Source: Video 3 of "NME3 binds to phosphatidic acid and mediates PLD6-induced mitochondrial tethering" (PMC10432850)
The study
The authors ask how NME3, a nucleoside diphosphate kinase family member that forms hexamers, acts on mitochondria, using mutants, lipid-binding assays and live imaging.

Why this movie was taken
To place NME3 on mitochondria on demand. Live Cos-7 cells co-express Tom20-CFP-FRB (cyan, mitochondrial outer membrane) and a Neon-FKBP construct (green). Rapamycin (100 nM) links FKBP to FRB and is meant to bring the green protein to the outer membrane. NME3 here lacks its N-terminal region (dN), which normally serves for mitochondrial localization. Four columns, one cell field each, left to right: Neon-FKBP alone (control); dNNME3 WT; dNNME3 HQ (H135Q, kinase-dead); dNNME3 ED (E40/46D, impaired hexamer formation). Rows: cyan, green, merge. The printed clock runs from 0 to 63.0 min over 127 frames, about 0.5 min apart; the exact moment of rapamycin addition is not stated. Caption says confocal. Scale bar 10 µm.

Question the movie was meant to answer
After rapamycin, what happens to the green protein and to the shape and arrangement of mitochondria, and does this differ between the constructs?

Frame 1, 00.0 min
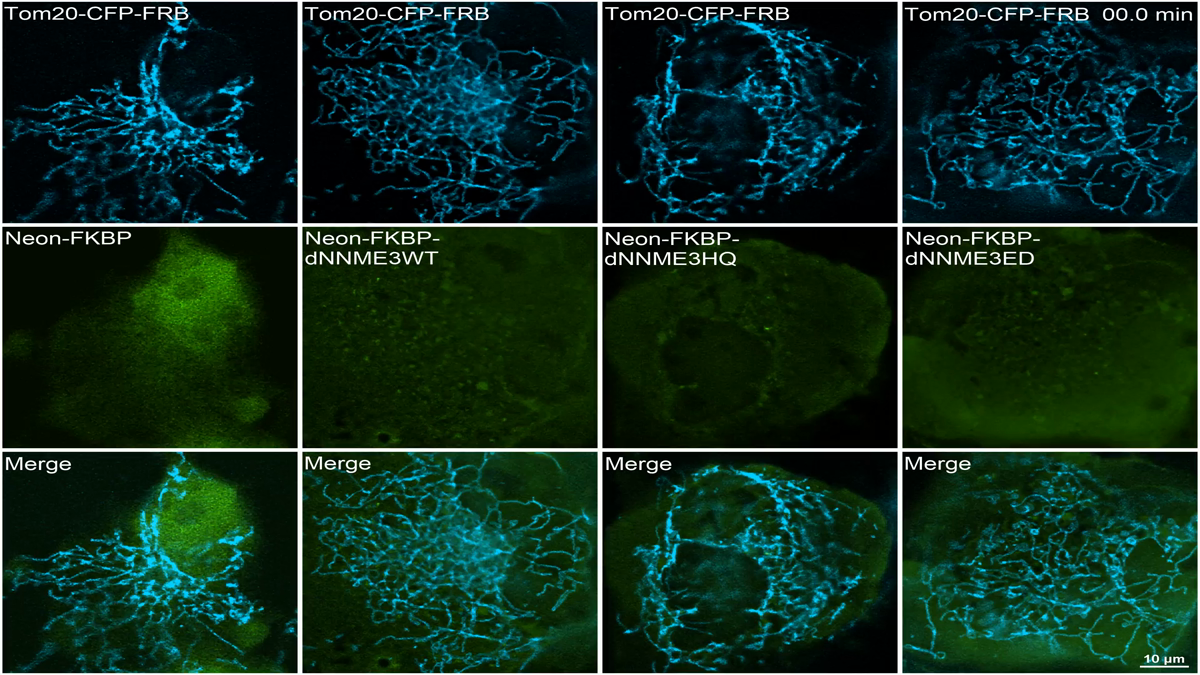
Each Cos-7 cell holds a mitochondrial network that is normally remodelled by fission, fusion and transport along microtubules. NME3 normally sits on the outer membrane through its N-terminus. Without that region, the protein should depend on rapamycin, which clamps FKBP to the FRB on Tom20. The four constructs therefore ask whether NME3 placed on the membrane changes mitochondria, and whether this needs kinase activity (lost in HQ) or proper hexamers (impaired in ED), with Neon-FKBP controlling for recruitment itself.

At the start, the FKBP proteins are essentially unrecruited, since no Neon signal traces the Tom20-marked tubules. Neon-FKBP fills the cytosol and is strongest over the nucleus, sparing a nucleolus-like spot, as expected of a protein small enough to pass nuclear pores. HQ is instead depleted from the nucleus, which would fit a large oligomer, though the image cannot show assembly state. All three NME3 constructs are dim and diffuse with scattered puncta of unknown identity, perhaps other organelles, aggregates or autofluorescent bodies.

Mitochondria in all four cells are mostly spread, branching tubules. They are not identical: the HQ cell's gather beside its nucleus, and the ED cell's include short, curled pieces and rings. Each cell must therefore be judged against its own start.

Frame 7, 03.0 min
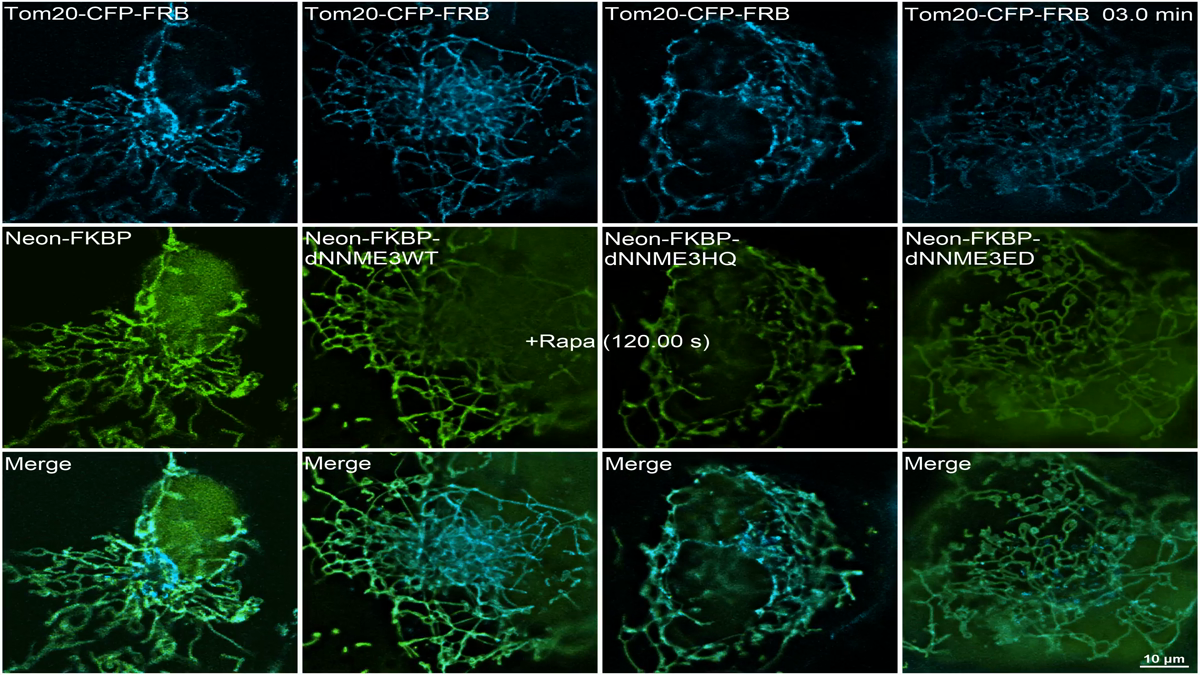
Rapamycin is now pulling the FKBP proteins out of the cytosol onto Tom20-FRB, and the printed label places its addition at 120 s. All three NME3 constructs trace mitochondria in the 2.0 min frame and Neon-FKBP follows at 2.5 min. That half-minute lag probably reflects drug arrival or scan timing rather than NME3. Recruitment therefore needs neither kinase activity nor normal hexamers.

Loading is uneven. Peripheral tubules carry strong Neon signal, while much of the Tom20 signal crowded beside the nucleus in the control, WT and HQ cells stays almost Neon-free. Outer mitochondria probably meet the drug first and deplete the nearby FKBP pool, although Tom20-FRB in another compartment could also look like this. The control nucleus still holds Neon-FKBP, which must leave through nuclear pores to bind.

Tom20-CFP is steady before rapamycin, then drops in each cell as Neon arrives, most in ED, where it falls to about half. The control's Neon-poor cluster dims less than its loaded tubules. This step fits energy transfer to Neon rather than Tom20 loss or gradual bleaching, and gives no sign that ED loads poorly. The networks remain tubular and branched, with some loops, and no construct-specific reshaping is evident yet.

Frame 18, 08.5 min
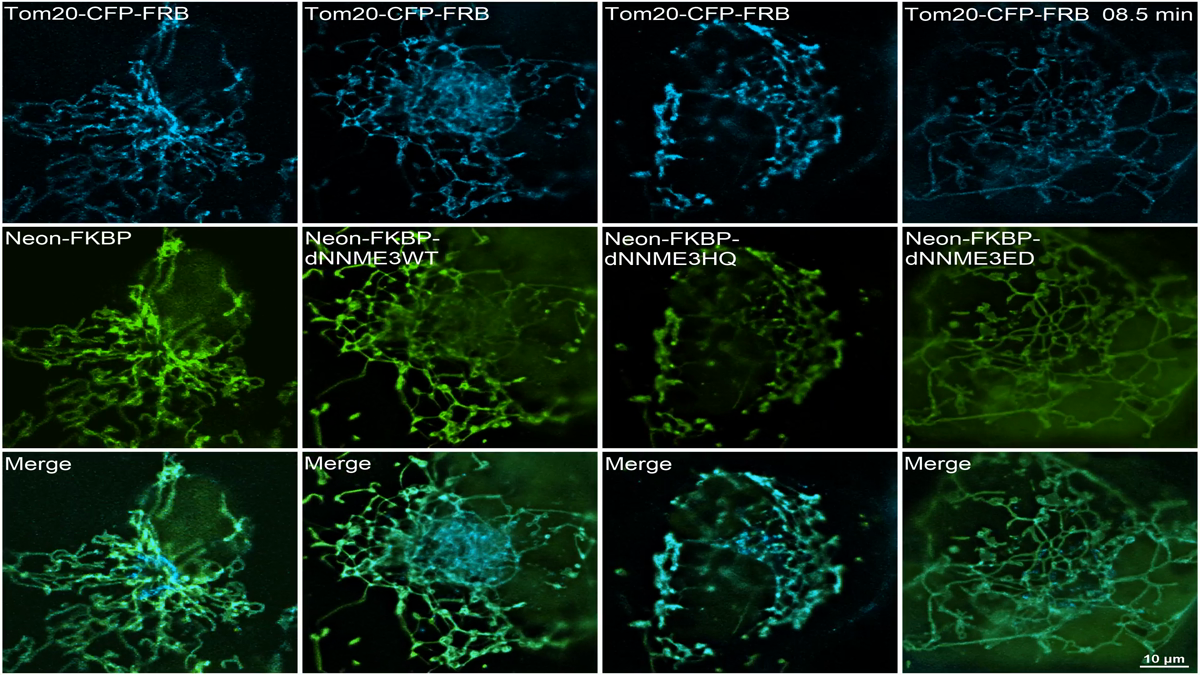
Mitochondria carrying dNNME3 WT or HQ are now changing shape, while the control and ED networks stay slender. Within a few minutes of loading, WT tubules draw into thick knots at tips and junctions, joined by thin strands. HQ tubules become short, thick clumps, and the peripheral arc beside the nucleus is now interrupted. Control mitochondria shift but remain long threads, and ED mitochondria keep an open mesh with only some compact ends. Recruitment alone therefore does not explain the change, and kinase activity appears dispensable.

Hexamers on the membrane could be holding neighbouring mitochondria together. However, a hexamer carrying several FKBPs might also cross-link Tom20-FRB artificially. Lower ED loading is another possibility, and focus cannot separate swelling from tight apposition.

In the control, nuclear Neon-FKBP drains steadily, as expected if the protein leaves through pores and is trapped outside. WT's perinuclear mitochondria remain Tom20-rich and Neon-poor, so their loading still lags.

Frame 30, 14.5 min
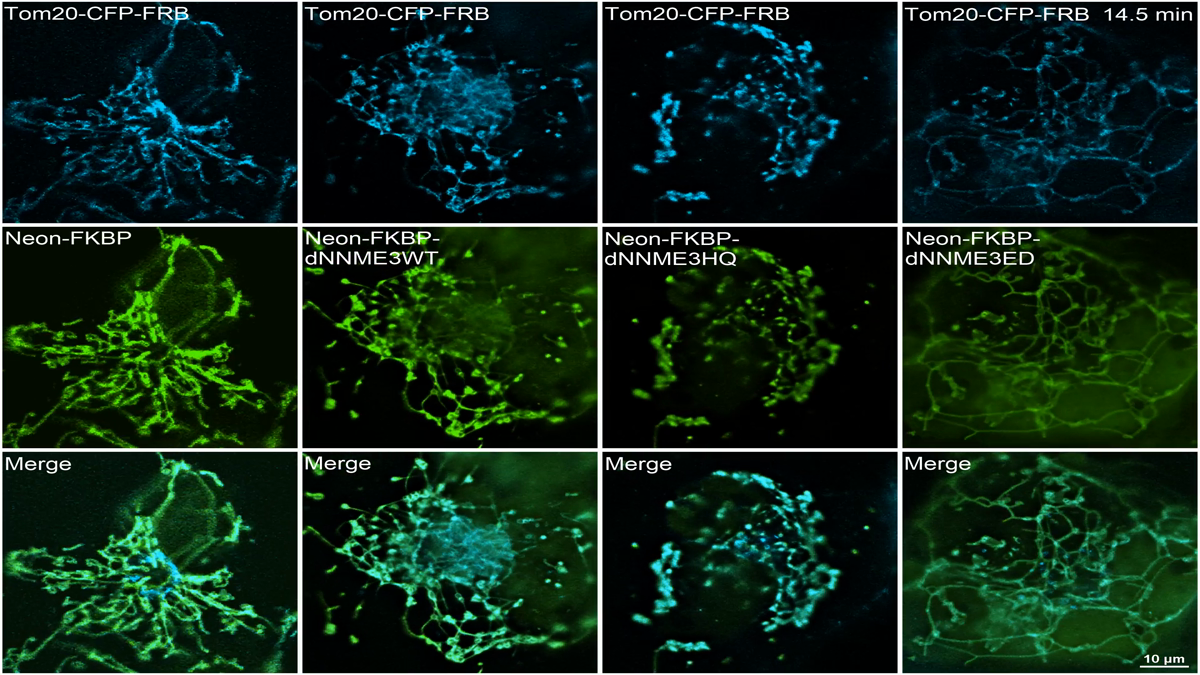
DNNME3 WT and HQ mitochondria keep condensing, and neighbouring mitochondria now seem to gather. In the WT cell, the open mesh at the lower edge closes into a thick, knotted band. Elsewhere, knots on thin strands persist and some outlying pieces lose their visible links, through fission, retraction or leaving focus. In the HQ cell, short clumps line up in packed rows while those beside the nucleus become separate bodies. This fits adhesion between outer membranes without kinase activity, but fusion is not shown, and artificial Tom20 cross-linking remains possible.

Control mitochondria rearrange but stay filamentous. The ED cell still has long, thin loops, yet its network is starting to simplify: some meshes disappear, total tubule length falls by roughly a quarter to a half, and compact pieces and thick nodes appear in the upper network. ED therefore begins to compact later than WT and HQ rather than being inactive. Its unchanging diffuse haze does not measure loading, because Neon has already cleared from the thin edge of the cytoplasm.

The WT tangle at the nucleus remains largely tubular while it is poor in NME3, but it is loading: its Neon-poor share has halved since 3 min. The control's Neon-poor patch shrinks far more slowly, so it may be slow-loading mitochondria or Tom20-FRB in another compartment.

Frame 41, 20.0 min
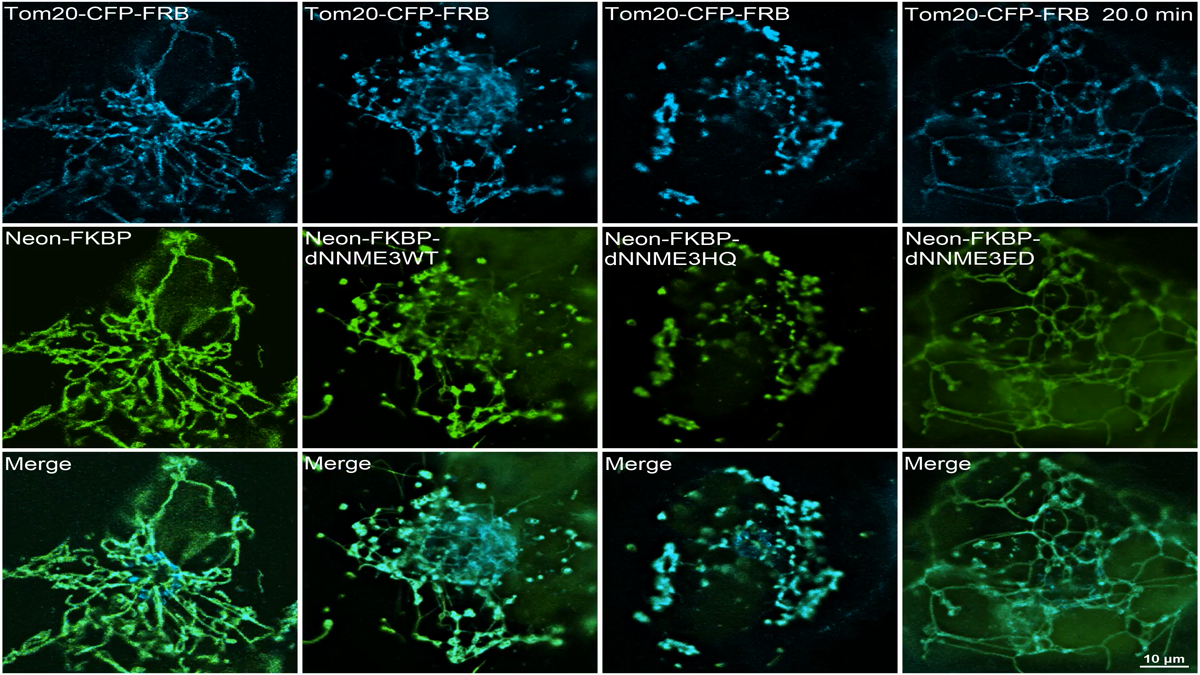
DNNME3 WT and HQ mitochondria go on compacting, but more slowly, as clusters already formed mostly hold together rather than new ones appearing. In the WT cell, tubules around the nucleus end in rounder knots, a few of them ring-like, perhaps where a tubule has curled and adhered to itself. The lower band draws into a tight knotted mass, with thin strands still joining many bodies. HQ's packed peripheral rows barely change position, as expected if lasting contacts hold neighbours together and restrict their movement.

Control mitochondria stay mobile: a thin tubule runs out beside the nucleus, another curves over it, and the radial threads separate more clearly. Transport and remodelling therefore survive rapamycin and recruitment. ED mitochondria still form an open mesh, but a coarser one: fewer, straighter tubules join compact nodes, and the upper tubules thicken into a chain. Their tubules have carried Neon since 2 min, so absent loading does not explain the delay, though lower density on the membrane still could.

The Tom20-rich, Neon-poor material beside the HQ nucleus is now fading, as bodies carrying both markers occupy the same region, while the control's patch persists in pieces.

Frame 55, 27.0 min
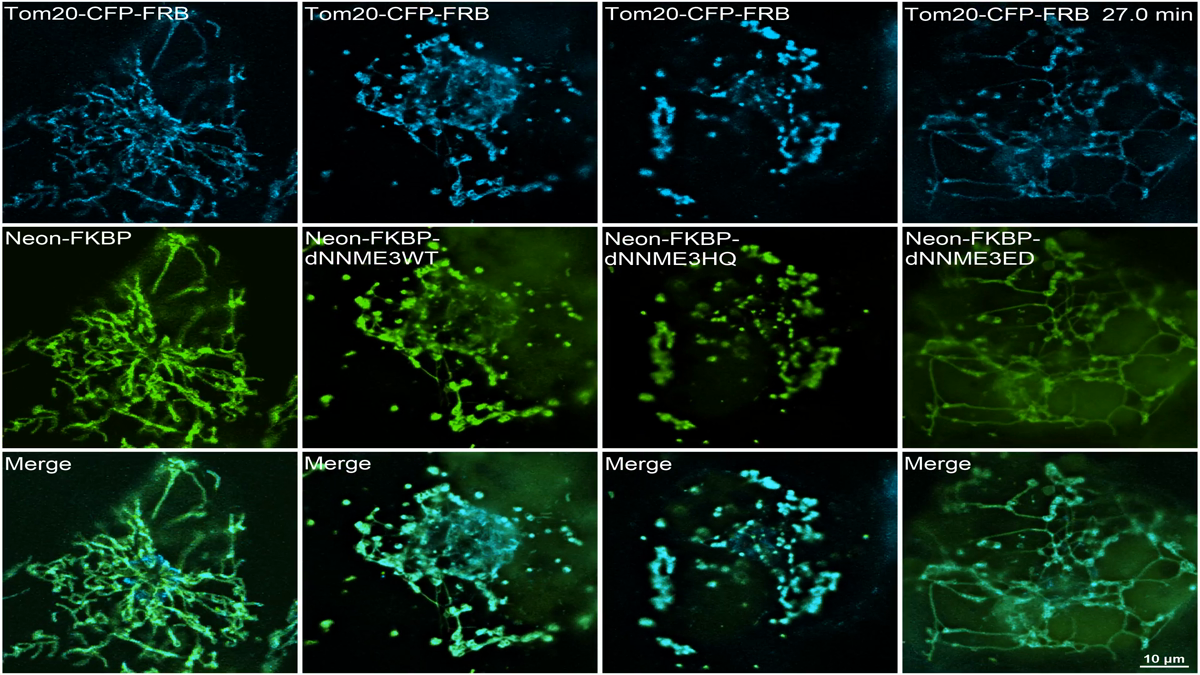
DNNME3 WT mitochondria keep compacting, partly by breaking, while the control network keeps remodelling. The open loop at the WT cell's lower edge parts at about 21.5 min; its detached lower piece rounds up by 26 min beside the lower knots, and the upper piece stays on the fine strands from the mass around the nucleus. The break could be fission or a strand pulled apart. Outlying WT mitochondria also round up: a tailed one gradually draws its tail into a compact body, with no neighbour visibly touching it. So not all the shape change needs contact between separate mitochondria. A tubule probably folds and adheres to itself, although swelling or loss of cytoskeletal tension could also round it.

HQ clusters barely move, consistent with durable contacts. Control threads bend, branch and shift within minutes yet stay slender, and the Tom20-rich patch persists.

ED mitochondria form thicker, beaded clumps in the upper network, where several more loops disappear, but long thin tubules remain elsewhere. Neon-traced tubule length has now fallen to about half of its early value in ED, WT and HQ alike, while the control's is unchanged. ED has therefore caught up after a late start, perhaps through residual hexamers or smaller oligomers, so its mutation delays rather than prevents compaction in this cell.

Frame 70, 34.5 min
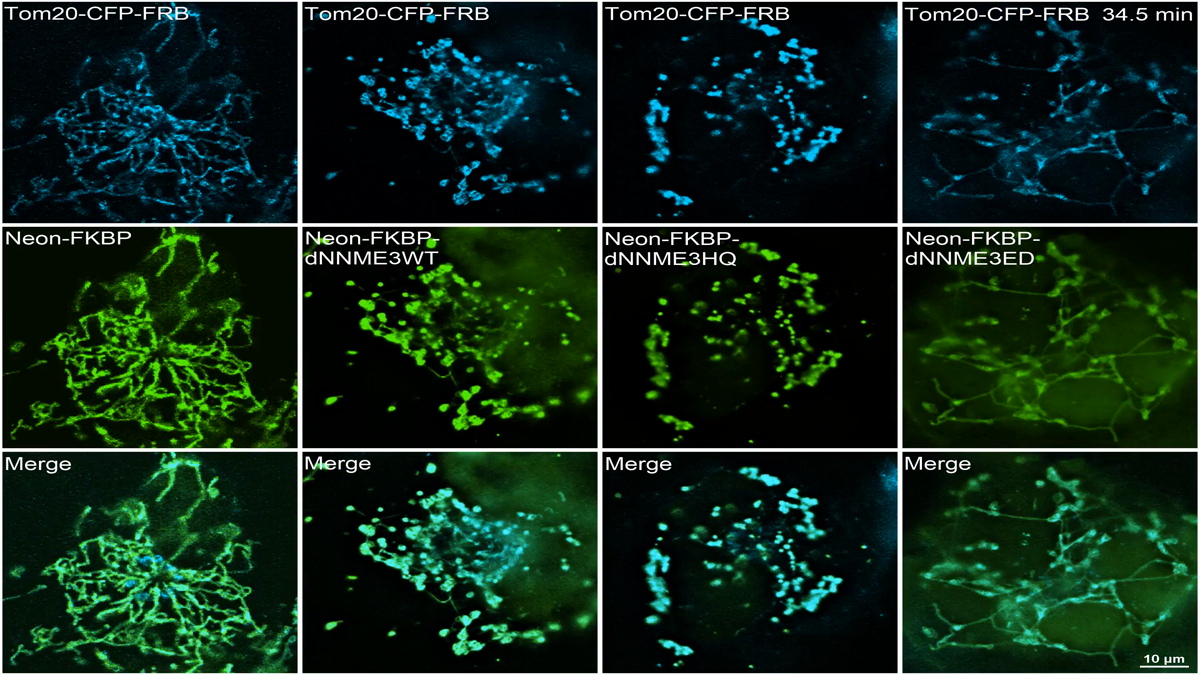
DNNME3 WT mitochondria remain compacted, and the tangle at the nucleus now follows, but outlying mitochondria can still be drawn out. The perinuclear tubules, which loaded last, break up into rounded bodies as their Neon share rises, so compaction follows NME3 arrival within one cell. One rounded outlying mitochondrion throws out a long, thin tail at about 28 min, draws it back within minutes, then tapers again. Rounding is therefore reversible, and part of the organelle can still be pulled out, probably by microtubule motors, against whatever folds it. In the lower WT cluster, the outstretched chain shortens into a tighter group with ring-like bodies, perhaps curled tubules, while fine strands persist. HQ clumps keep nearly the same positions, supporting lasting contacts without kinase activity.

Control tubules remain slender, though some peripheral ends now bend into hooks and loops. Curling alone is therefore not specific to NME3; thick, durable knots are.

ED's mesh becomes coarser as more loops disappear, leaving thick nodes joined by thin, straight strands. Its tubule length has fallen about as far as in WT, which points to delayed activity, perhaps through residual hexamers or smaller oligomers. Lower density on the membrane could explain the delay, and focus drift may exaggerate the thickening.

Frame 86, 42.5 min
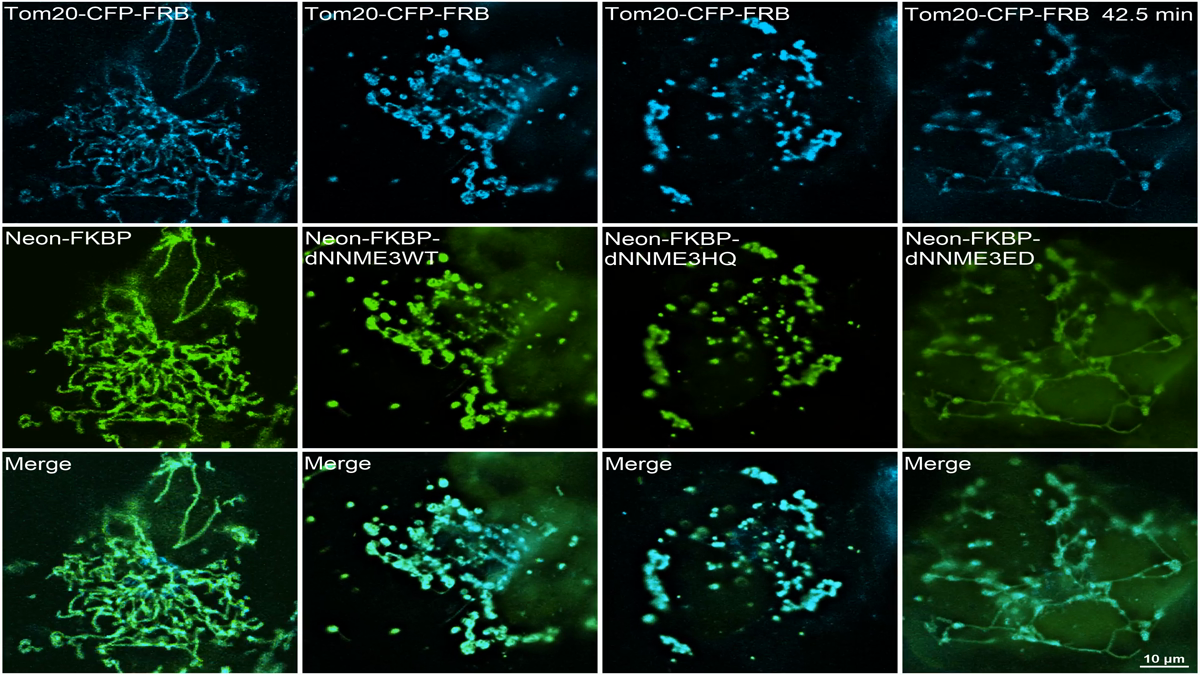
DNNME3 WT mitochondria are now separating into round bodies as the fine strands between them are lost. The thin strand toward the lower group disappears, while a beaded row now reaches down to it from the perinuclear mass, so contacts still form or tighten. Many bodies show Tom20 as a rim around a dim centre. Earlier I favoured curled tubules for the rings; so many closed, rounded rims make swollen, spherical mitochondria at least as likely, and this resolution cannot decide. The tailed outlier is compact by 39 min, yet at 42.5 min a faint thread trails from it again, so outlying bodies can still be drawn out.

HQ clumps hold almost the same arrangement, consistent with stable contacts that do not need kinase activity.

Control mitochondria stay dynamic: two long, slender tubules over the nucleus meet at their tips by about 40.5 min, and the V they form is continuous at its point by 42.5 min. This could be fusion or close overlap. The radial threads become more wavy, and the Neon-poor patch is shrinking.

ED mitochondria lose a long upper strand and form a beaded ring, yet thin tubules still span the lower cell. The compact nodes hold their places more than before, which fits continuing adhesion, although blur in the upper nodes limits how far their thickness can be trusted.

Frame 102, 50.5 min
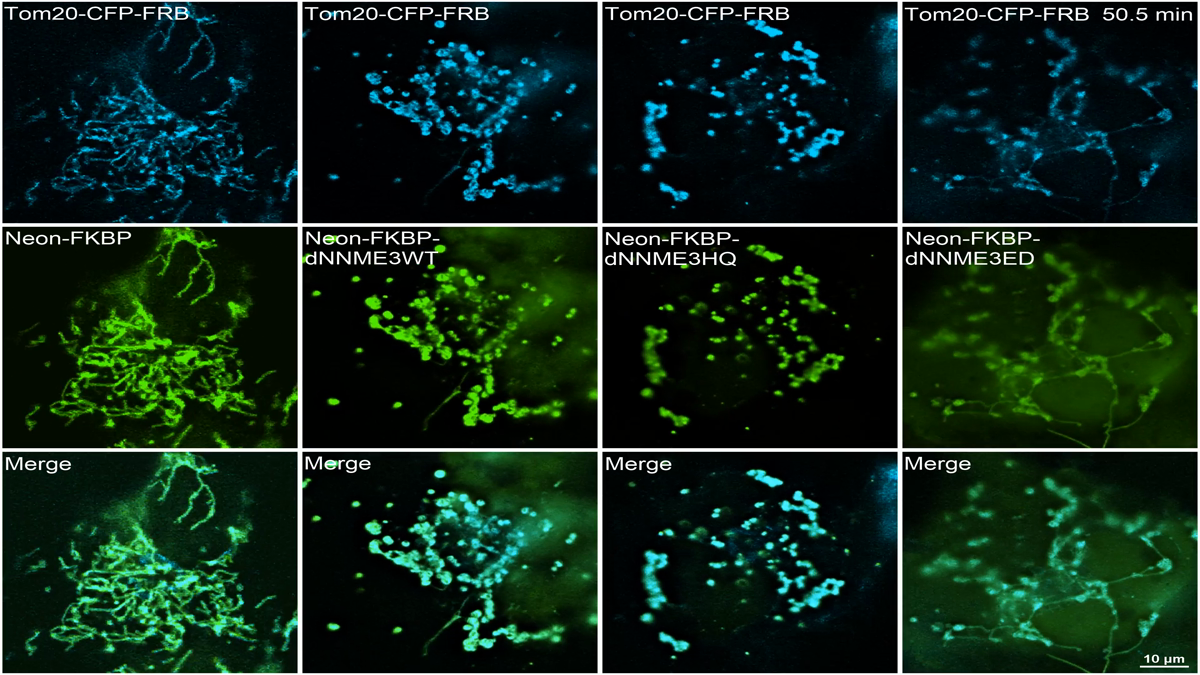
DNNME3 WT mitochondria are now almost all compact bodies packed in chains and clusters, yet they can still be drawn into tubules. From about 45 min a long, thin strand runs from the base of the perinuclear mass, past the lower cluster, into open cytoplasm and is still there at 50.5 min. It is probably pulled along microtubules; in other mammalian cells the kinesin KIF5B draws out thin mitochondrial tubules [PMC7478960]. Tom20-rimmed bodies crowd around the nucleus but remain individually visible, which fits adhesion without complete fusion. HQ clusters change little, again showing that durable contacts do not require kinase activity.

Control mitochondria remain slender and mobile. The continuous V over the nucleus rounds into a U by about 44 min and breaks at its bend at 48 min. By 49.5 min the upper end of the freed arm appears joined to the other thread. This could be fission followed by fusion, or contact and overlap.

ED mitochondria keep compact upper nodes, while a lower loop opens as one of its tubules lets go, leaving a long, descending tubule. Between frames the ED pattern now holds nearly as still as WT or better, and only the links between its nodes still remodel as thin tubules.

